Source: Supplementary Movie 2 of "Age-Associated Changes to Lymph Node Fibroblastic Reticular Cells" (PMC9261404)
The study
The authors ask whether ageing alters the stroma of mouse lymph nodes, and whether this affects the upkeep of naïve T cells. They use live two-photon imaging of lymph node slices, tissue staining, flow cytometry and cell transfer, comparing young (2-3 months) and aged (16-20 months) mice.

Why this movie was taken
It is one of two example movies from aged hosts, shown alongside one from a young host. EGFP-expressing naïve CD8+ T cells from a young mouse (green) were injected into an aged wild-type mouse 24 h before the inguinal lymph nodes were removed, sliced and imaged live at 37°C. Cyan is label-free second-harmonic signal from collagen, which includes the lymph node capsule. The imaged region includes zones corresponding to the paracortex. Single panel; each frame is a maximum projection through 40 µm depth. The stated interval is 15 s for 15 min; the printed clock runs from 0 to about 16.5 min over 60 frames (about 17 s per frame). Scale bar 100 µm.

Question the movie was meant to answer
How do young naïve T cells move within this aged lymph node slice, and how does their movement relate to the collagen around them?

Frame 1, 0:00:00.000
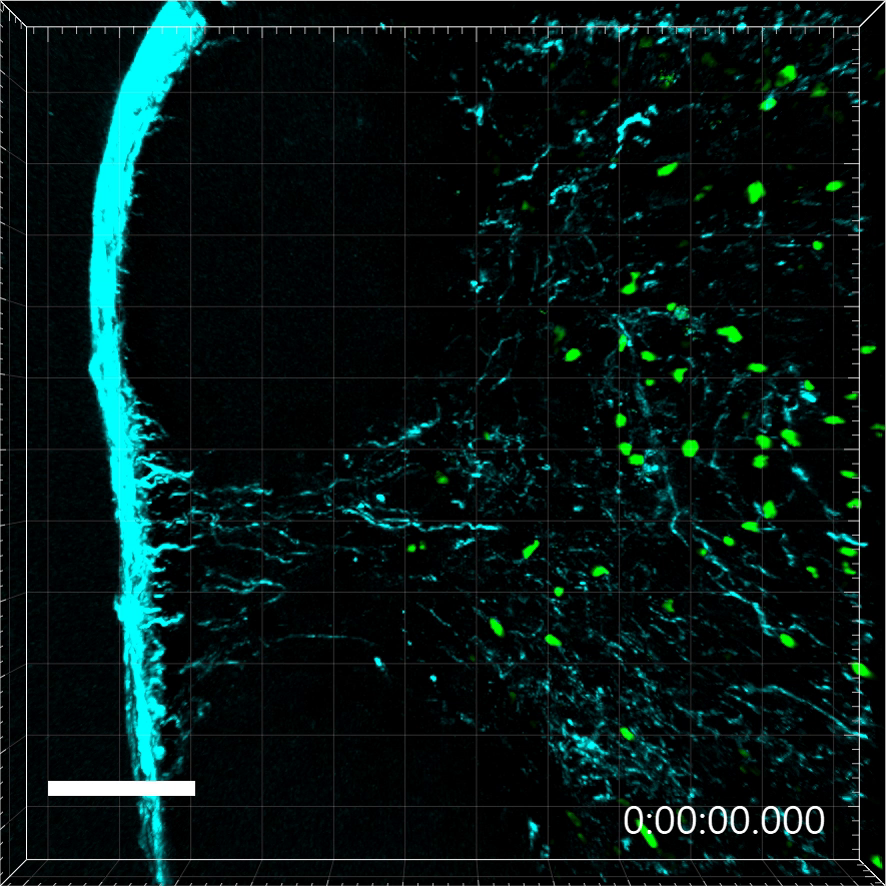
A naïve CD8+ T cell survives by patrolling the lymph node paracortex, where fibroblastic reticular cells (FRCs) wrap collagen-cored fibres, guide crawling and supply the chemokines CCL19 and CCL21 along with the survival factor IL-7. In young nodes, other work shows such cells walking at roughly 10 µm/min, changing direction often (PMC4865483). Here young EGFP+ T cells report on an aged host's stroma, so any altered motility would point to the environment rather than to old T cells. The FRCs and host lymphocytes are unlabelled; second-harmonic signal shows only fibrillar collagen, so dark areas are not empty.

After 24 h, the transferred cells have homed and settled deep in the node, scattered through a branching collagen meshwork. The matching young-host slice shows almost no such collagen inside its capsule, so this meshwork probably includes fibrosis as well as normal paracortical reticulum, although signal settings may differ. Beneath the dense capsule lies a rounded, collagen-poor zone roughly 250-300 µm across, probably a B-cell follicle, which holds almost no transferred T cells. That fits CCR7-guided retention in T zones. Beside it, collagen strands run inward from the capsule, probably through an interfollicular passage, with only a few T cells among them. Many T cells are elongated, suggesting polarised crawling, while others are rounded; one frame cannot show which are moving, and the 40 µm projection cannot prove that a cell touches a fibre.

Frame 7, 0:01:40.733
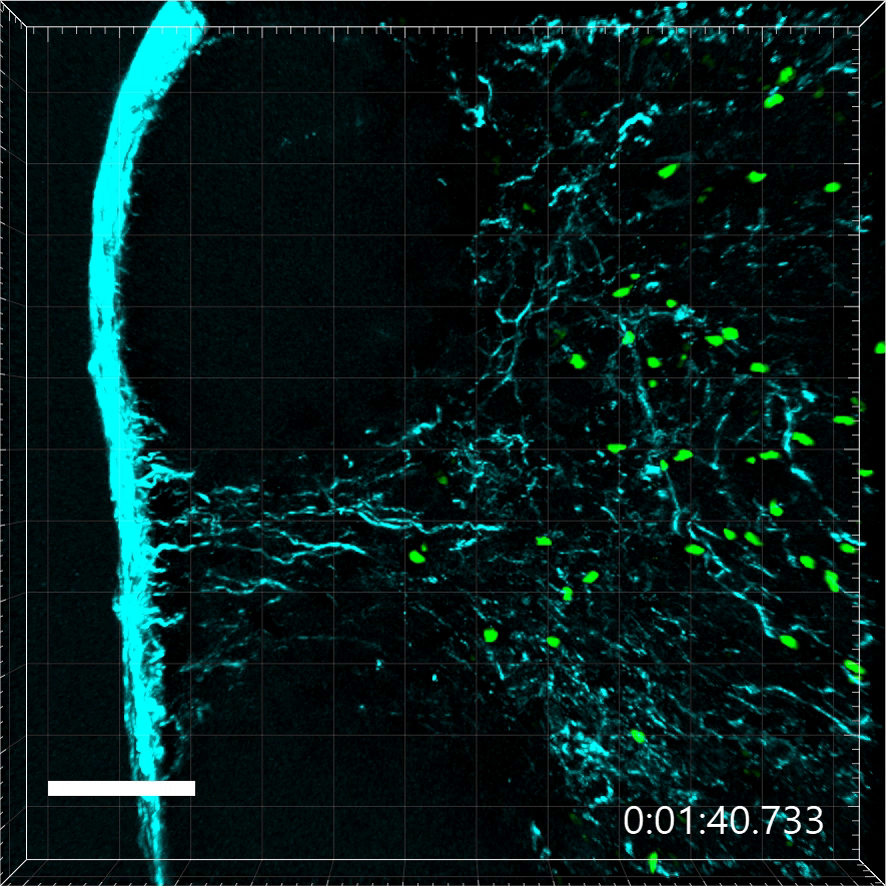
The transferred T cells are patrolling, but unevenly and mostly slowly: in 100 s the typical cell shifts only about 6 µm, while some travel roughly 10-15 µm. In the deep T zone, one cell advances while a neighbour beside a collagen strand holds its place. Near the inner end of the interfollicular strands, two cells approach each other from opposite sides. Such mixed headings point to individual crawling rather than tissue drift or a shared chemoattractant pull. Several cells round up or elongate, as expected when actomyosin reshapes an amoeboid cell.

One large T-cell profile resolves into two. These are probably overlapping cells separating, since naïve cells seldom divide.

Some travelling cells cross collagen-poor gaps while others linger beside fibres, so visible collagen alone does not predict speed; unlabelled FRC processes may still guide them. The follicle-like zone stays essentially free of transferred cells.

About a fifth of the T cells leave view in this short time (roughly 55 fall to 43) and hardly any arrive, while many more branches of the reticulum become visible. Collagen is not deposited this fast, so the imaged depth is shifting through the tissue; most of these losses therefore probably reflect focal drift, not T cells dying or departing.

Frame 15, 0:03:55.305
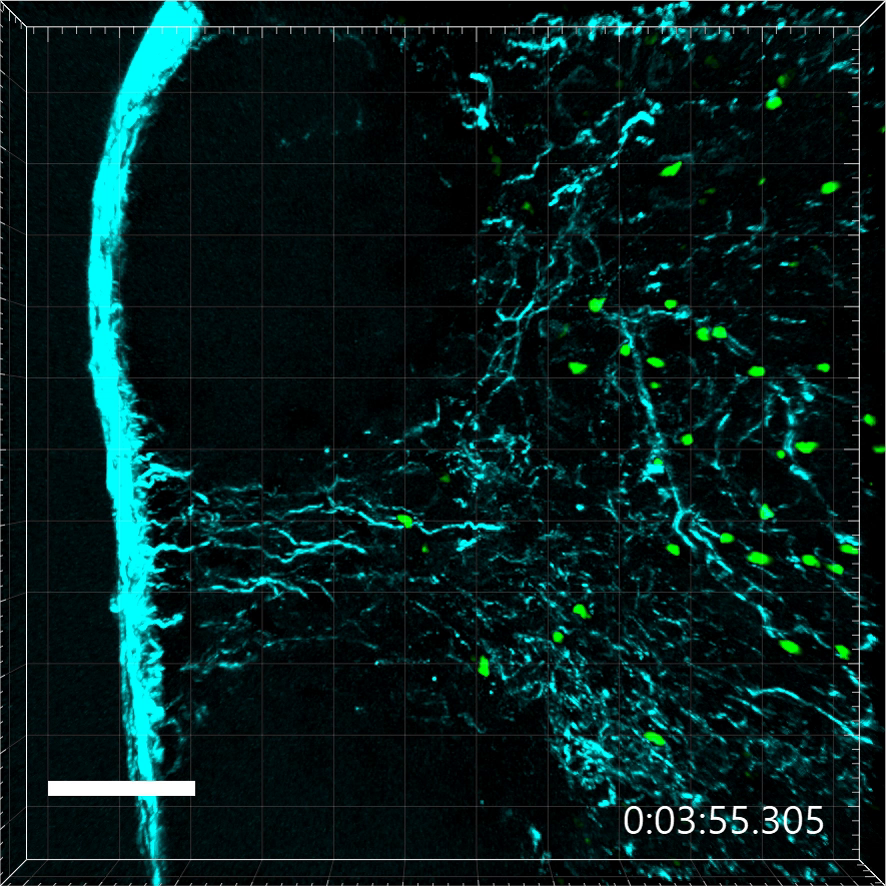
The aged host's T zone still supports active crawling, but with strong differences from cell to cell. The T cell among the interfollicular strands travels steadily about 25 µm, near 11 µm/min, and comes to overlap a collagen strand. Its closest neighbour toward the node interior moves about 20 µm roughly the opposite way. Another cell advances a similar distance toward the follicle-like zone with a tapered rear, probably a uropod pulled along by myosin contraction. Meanwhile the collagen network barely shifts sideways, so the tissue is not carrying these cells.

Such walkers are a minority. About half of the T cells that stay in view move less than 5 µm in these 2.2 min, some beside collagen and some in gaps. Local adhesion or FRC contacts could hold them, but slicing damage or ordinary pausing could too.

Two cells near the inner end of the passage shrink or fade and disappear. They may have crawled out of the imaged depth, but deep collagen is still coming into view, so continuing focal drift is at least as likely. The follicle-like zone remains essentially unentered.

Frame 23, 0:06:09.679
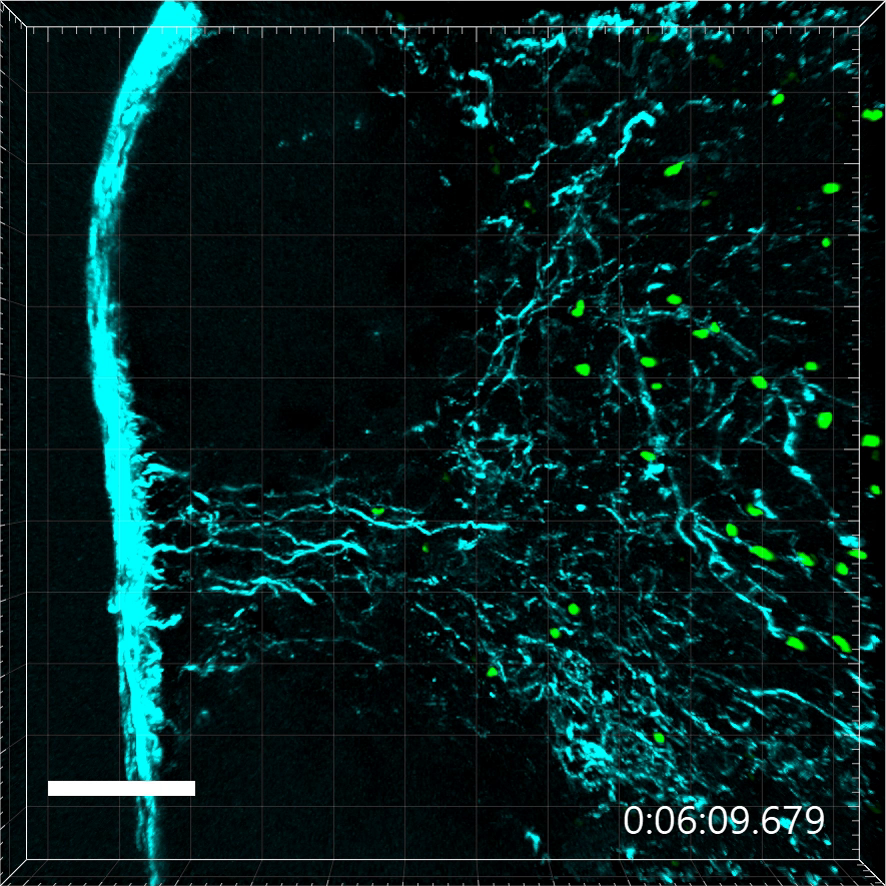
The young T cells keep crawling intermittently, and single cells switch between pausing and walking. Beside a thick collagen strand in the deep T zone, one elongated cell barely advances for about a minute, then rounds up, turns and moves off, covering roughly 20 µm in all and briefly reaching about 14 µm/min. Such stop-and-go turning is typical of naïve T cells in other nodes, and probably reflects a new actin-rich front forming, perhaps on another FRC branch.

The interfollicular cell keeps heading toward the capsule along the strands' axis, more slowly at 8-9 µm/min, and dims as if leaving the imaged depth. Three deeper cells fade almost in place, suggesting movement in depth that this projection hides; newly visible collagen implies that focal drift also contributes.

Several cells lined up along the branching collagen tract shift only a few micrometres. Since both walkers and lingerers lie near fibres, collagen proximity alone still does not predict speed.

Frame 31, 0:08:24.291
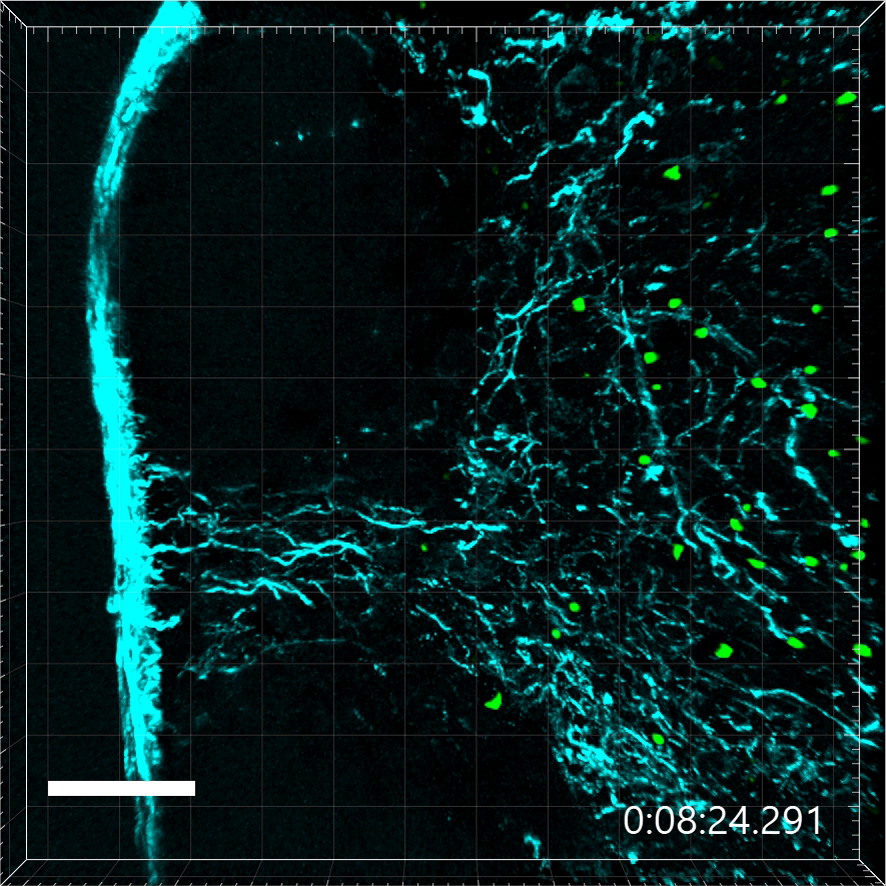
The T cells continue to move in three dimensions, so the aged T zone is exchanging cells with tissue above or below the imaged depth. For the first time arrivals match losses. Several cells emerge from almost nothing, one at the fork of the thick collagen strand and one in a gap below it, then shift little sideways. The earlier walker toward the follicle-like zone appears to fade and return at the same place within about a minute. The interfollicular cell disappears. Slow drift of focus in one direction does not readily explain a cell that goes and comes back, so at least some of these changes are probably crawling in depth.

One deep cell crawls about 12 µm toward a thick collagen strand at roughly 10 µm/min, then turns and creeps several micrometres along it. FRC adhesion or chemokine on that fibre may have redirected it, though one turn cannot establish guidance. At the inner end of the passage, another cell brightens and moves about 20 µm along the edge of a second collagen-poor area, with no collagen strand visibly tracking its path. A third, far from any thick strand, also walks about 20 µm.

Most cells hold position beside fibres or in gaps, the typical one shifting under 3 µm, so this slice supports walking without engaging every cell.

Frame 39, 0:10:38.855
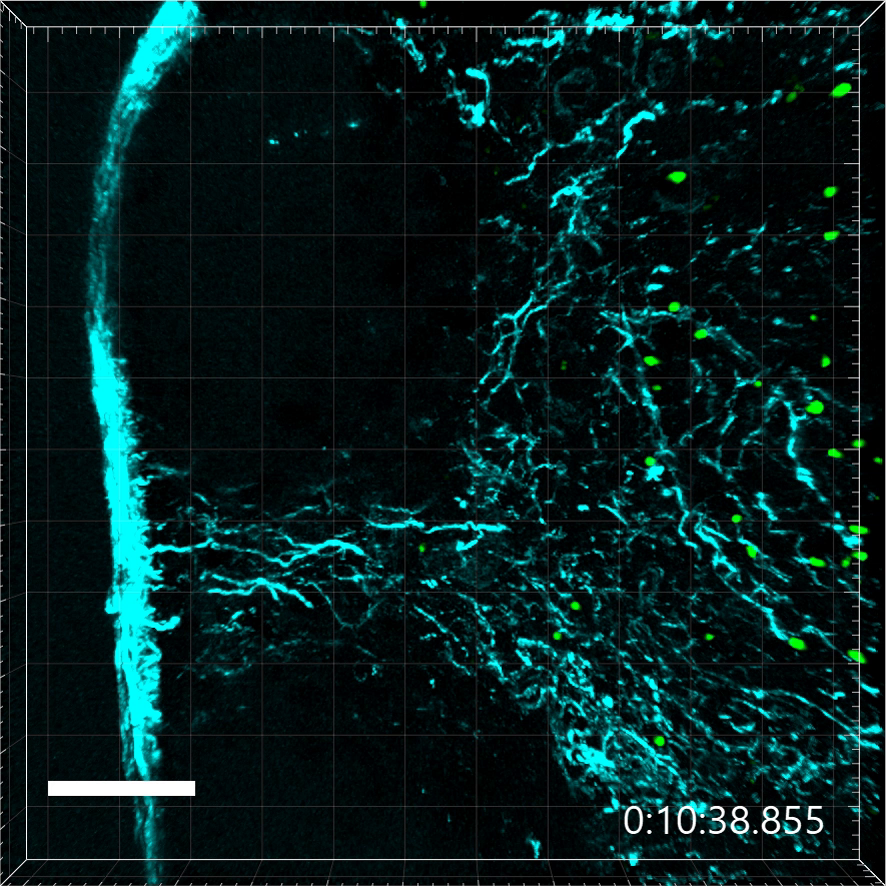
Most young T cells that change are now leaving view. The cell edging the second collagen-poor area shrinks steadily and is gone in about 90 s. The large cell that had emerged in the gap below the thick strand's fork stretches into a crescent, drifts about 13 µm and dwindles to a small profile. The cell that had emerged at the fork itself fades after little more than a minute.

More cells leave than arrive, while capsule and reticulum branches beside the follicle-like zone fade and ring-shaped collagen outlines, probably small vessels, sharpen deeper in the node. The imaged volume is therefore probably tilting or sinking through the tissue, which must account for part of the loss; crawling in depth cannot be separated from it cell by cell.

Lateral crawling is modest, with a typical shift of about 2 µm in 2.2 min and no tracked cell travelling more than 15 µm. A cell above the thick strand elongates late, then moves roughly 10 µm. Its neighbour at the strand's upper end repeatedly stretches and rounds but advances only a few micrometres, so its cytoskeleton remains active without much travel. Another overlying a deeper strand barely moves throughout, perhaps retained by FRC adhesion.

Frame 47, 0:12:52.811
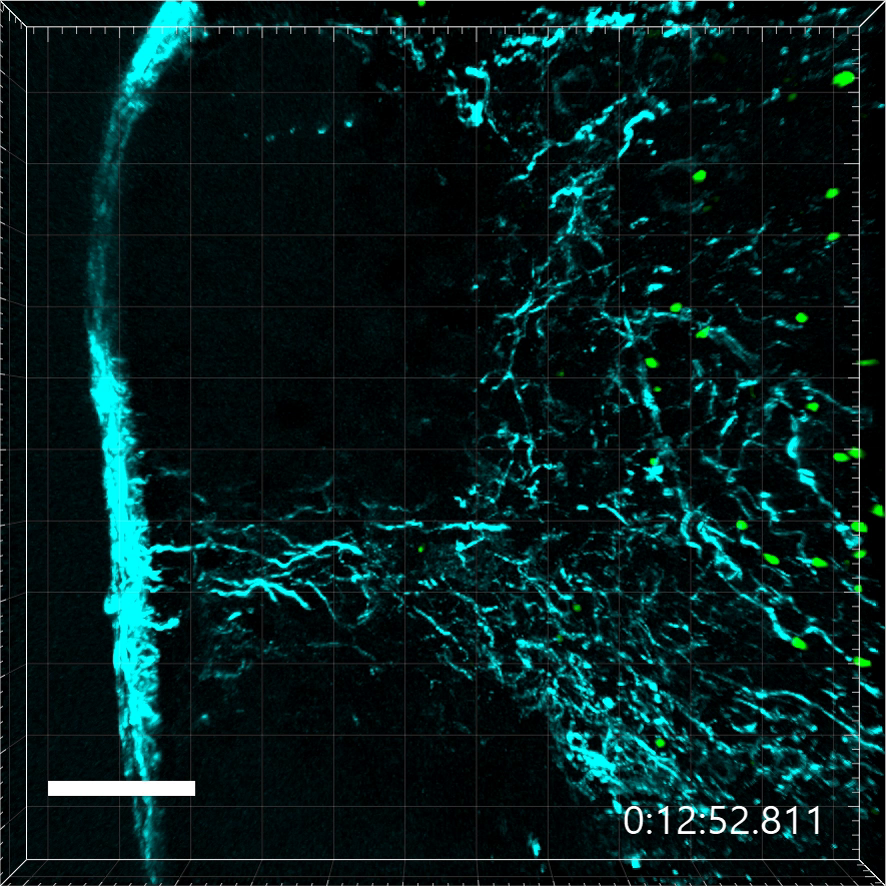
The aged T zone still supports crawling in bursts, with a minority of the young T cells doing most of the travelling. Near the thick strand, one cell moves about 15 µm across a collagen-poor gap, reaching roughly 12 µm/min before nearly stopping in an elongated shape. Its neighbour at the strand's lower end holds its place. Another cell starts slowly beside a probable vessel, then accelerates to about 10 µm/min along the edge of its collagen ring. Perivascular FRCs could guide it, but one short track cannot show this.

Two deeper cells creep together until they almost touch, perhaps by chance on a shared unlabelled stromal path, since naïve cells without antigen rarely form lasting contacts.

Nearer the follicle-like zone and the inner passage, several T cells dim or vanish almost in place while nearby fine collagen thins. Deeper stationary cells stay bright, so slightly tilted focal drift probably contributes more here than coordinated departure.

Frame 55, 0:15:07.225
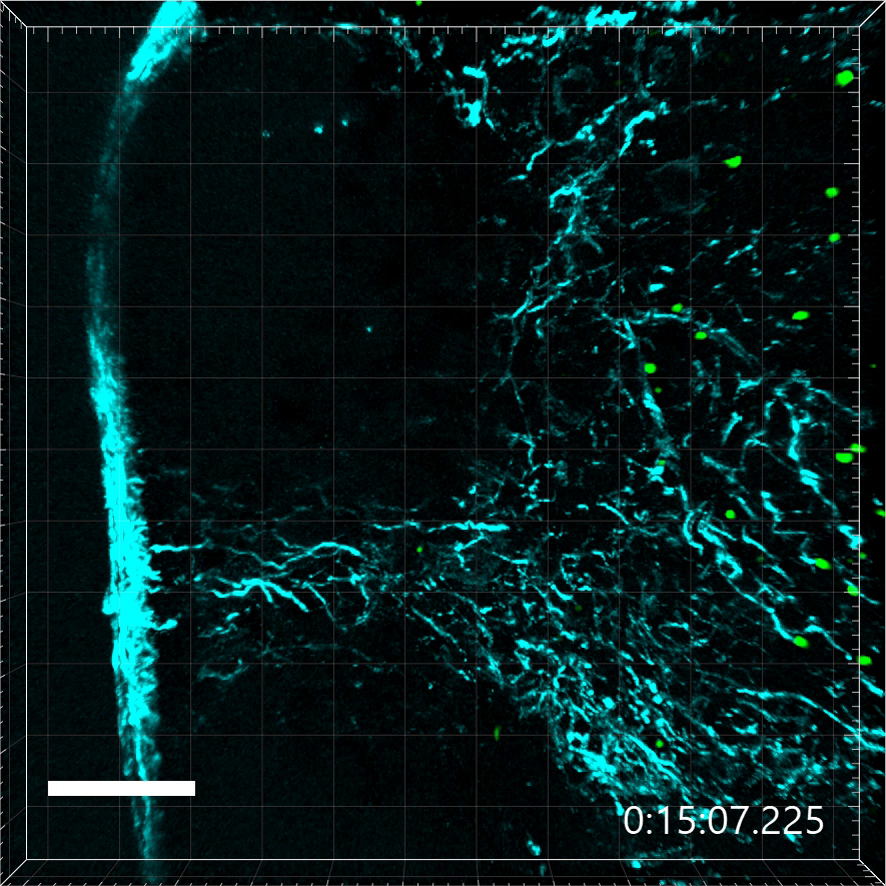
The young T cells still divide into a few sustained walkers and many lingerers. The cell that was following the probable vessel's collagen ring leaves it and crosses into collagen-sparse tissue, stretching as it goes and covering about 25 µm at roughly 11 µm/min. Visible collagen is therefore not needed for brisk crawling, although unlabelled FRC processes could carry it. Near the thick deep strands, another cell pauses for about a minute, then creeps some 10 µm.

The two deep cells that had come together remain side by side, while cells at the strand ends and in gaps barely move.

Several deep T cells disappear, one after thinning into a streak and another beside a neighbour that stays bright. Crawling out of the imaged depth probably explains these better than focal drift alone, though fine collagen near the follicle-like zone keeps fading.

Late on, an elongated T cell brightens over about a minute inside the second collagen-poor area, roughly 20 µm from where an earlier walker along its edge had faded about five minutes before. It could be the same cell returning from another depth or a new one; either way, that area is not closed to them.

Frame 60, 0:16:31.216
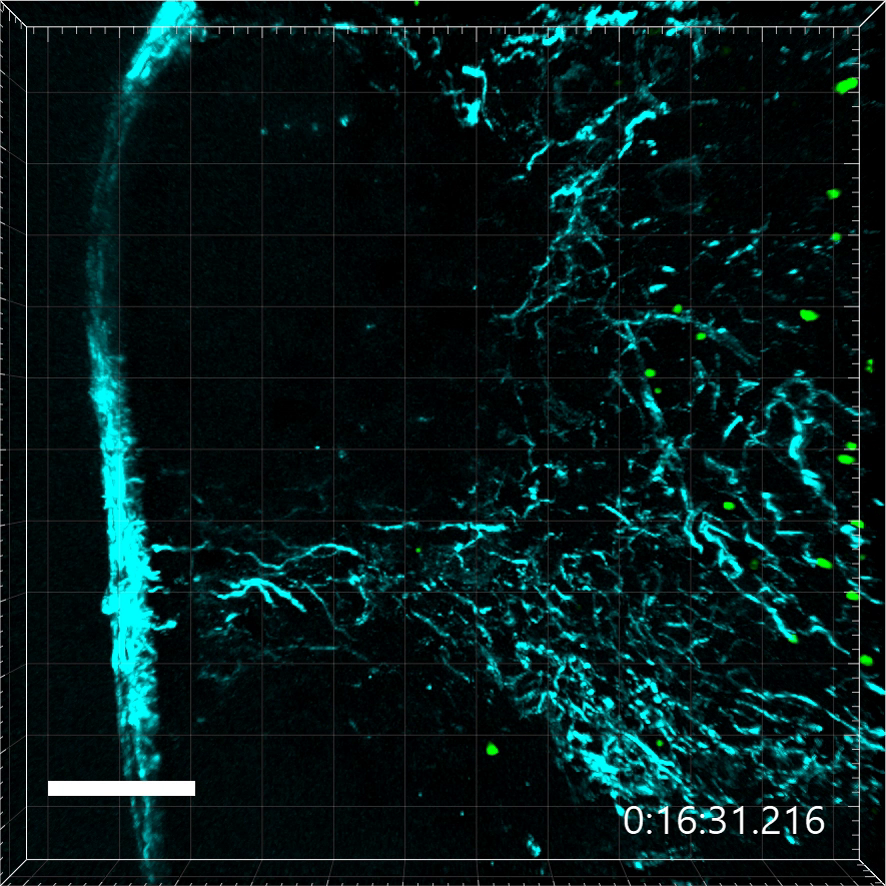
The young T cells spend the end of the recording mostly lingering, and the clearest changes are in depth. In the collagen-sparse tissue near the probable vessel, a cell, probably the recent sustained walker, dwindles almost in place and vanishes. Neighbours stay bright, so it most likely crawled out of the imaged depth. Another shrinks at the lower end of a thick deep strand.

The cell inside the second collagen-poor area grows brighter, moves about 11 µm at roughly 8 µm/min, then becomes more compact. This strengthens the case that cells can enter and crawl there, probably on unlabelled stroma.

The two deep cells stay together while shifting only a few micrometres, and several others beside fibres or in gaps hold position.

Overall, T-cell patrol in this aged slice is slow and confined. A few cells reach normal walking speed in bursts, but the typical cell makes only about 3 µm/min measured over about a minute, against roughly 10 in the matching young-host slice and 8-9 in an aged slice with little collagen. Slowing thus goes with the dense meshwork rather than with host age alone, though single slices cannot prove the cause. Within this slice, visible collagen neither confines every walker nor clearly separates walkers from lingerers.

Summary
Young naïve CD8+ T cells patrol this collagen-rich aged T zone slowly and in short bursts, probably on unlabelled FRCs that supply adhesion and chemokine. At 0:00, the cells lay mainly among deep branching collagen and were almost absent from a rounded, probable B-cell follicle beneath the capsule. By 3:55, a few had walked 20-25 µm in different directions at about 11 µm/min, while about half of those followed moved less than 5 µm. Between 6:10 and 8:24, individual cells paused, turned and restarted, and about as many emerged in depth as faded. In every other stretch, disappearances outnumbered arrivals. Short bursts of crawling continued beside a probable vessel and across collagen-sparse tissue (12:53-15:07). By 16:31, only about a third as many T cells were visible as at the start (roughly 55 fell to 19), and most that remained were lingering. The collagen in view changed throughout, fastest in the first minutes: deep fibres brightened while the capsule beside the follicle dimmed. Tilted focal drift therefore probably caused much of this fall, which cannot be read as T cells dying or leaving the node. T-cell numbers held roughly steady in the young-host slice and in the less fibrotic aged slice.

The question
Young T cells in this slice crawl intermittently with mixed headings. The clearest walkers reach about 8-16 µm/min, but the typical cell makes only about 3 µm/min measured over about a minute. Measured the same way, cells make roughly 10 µm/min in the young-host slice and 8-9 µm/min in the aged slice with little collagen. Slow, confined movement therefore goes with the dense meshwork rather than with host age alone, although these are single slices and tissue damage or region could contribute. Typical speed fell further during the recording, partly perhaps because walkers left view.

Within the slice, the link to collagen is loose. One cell overlapped an interfollicular strand at 3:55, and another turned along a thick strand by 8:24. Another followed a collagen ring at 12:53, then crossed collagen-sparse tissue by 15:07. Lingerers occupied both settings. Cells in denser collagen tended to be slower, but too weakly for these few tracks to establish. Visible collagen is not required for walking, and projection, drift and unlabelled FRCs prevent claims about contact or guidance.

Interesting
Several T cells hold almost the same place for many minutes, including some on the branching tract from 3:55 to 16:31, and tiny profiles persist too. The arrest is clear, but its cause is not. Cells could be held by FRC or dendritic-cell contacts, trapped by the meshwork, or damaged by slicing; the tiny profiles may be fragments. Viability dye, stromal labels and imaging at several depths would help.

A T cell appears inside the second collagen-poor area by 15:07 and crawls there by 16:31, close to where an earlier walker had faded soon after 9:48. I am fairly sure of the movement within this projection, but unsure whether it is the same cell and which compartment this is. It could be a follicle edge or T-zone tissue with sparse collagen. B220, CCL21, CD35 and podoplanin staining would distinguish these.

A row of small collagen spots persists within the probable follicle from about 3:55 onward and slides slowly in one direction while the surrounding tissue does not. That suggests slanting fibres cut at a changing depth, possibly the sparse parallel conduits described in other mouse follicles (PMC6922347). I have low confidence that they are conduits. Injected small fluorescent dextran with ER-TR7 staining, compared across ages, would test this.

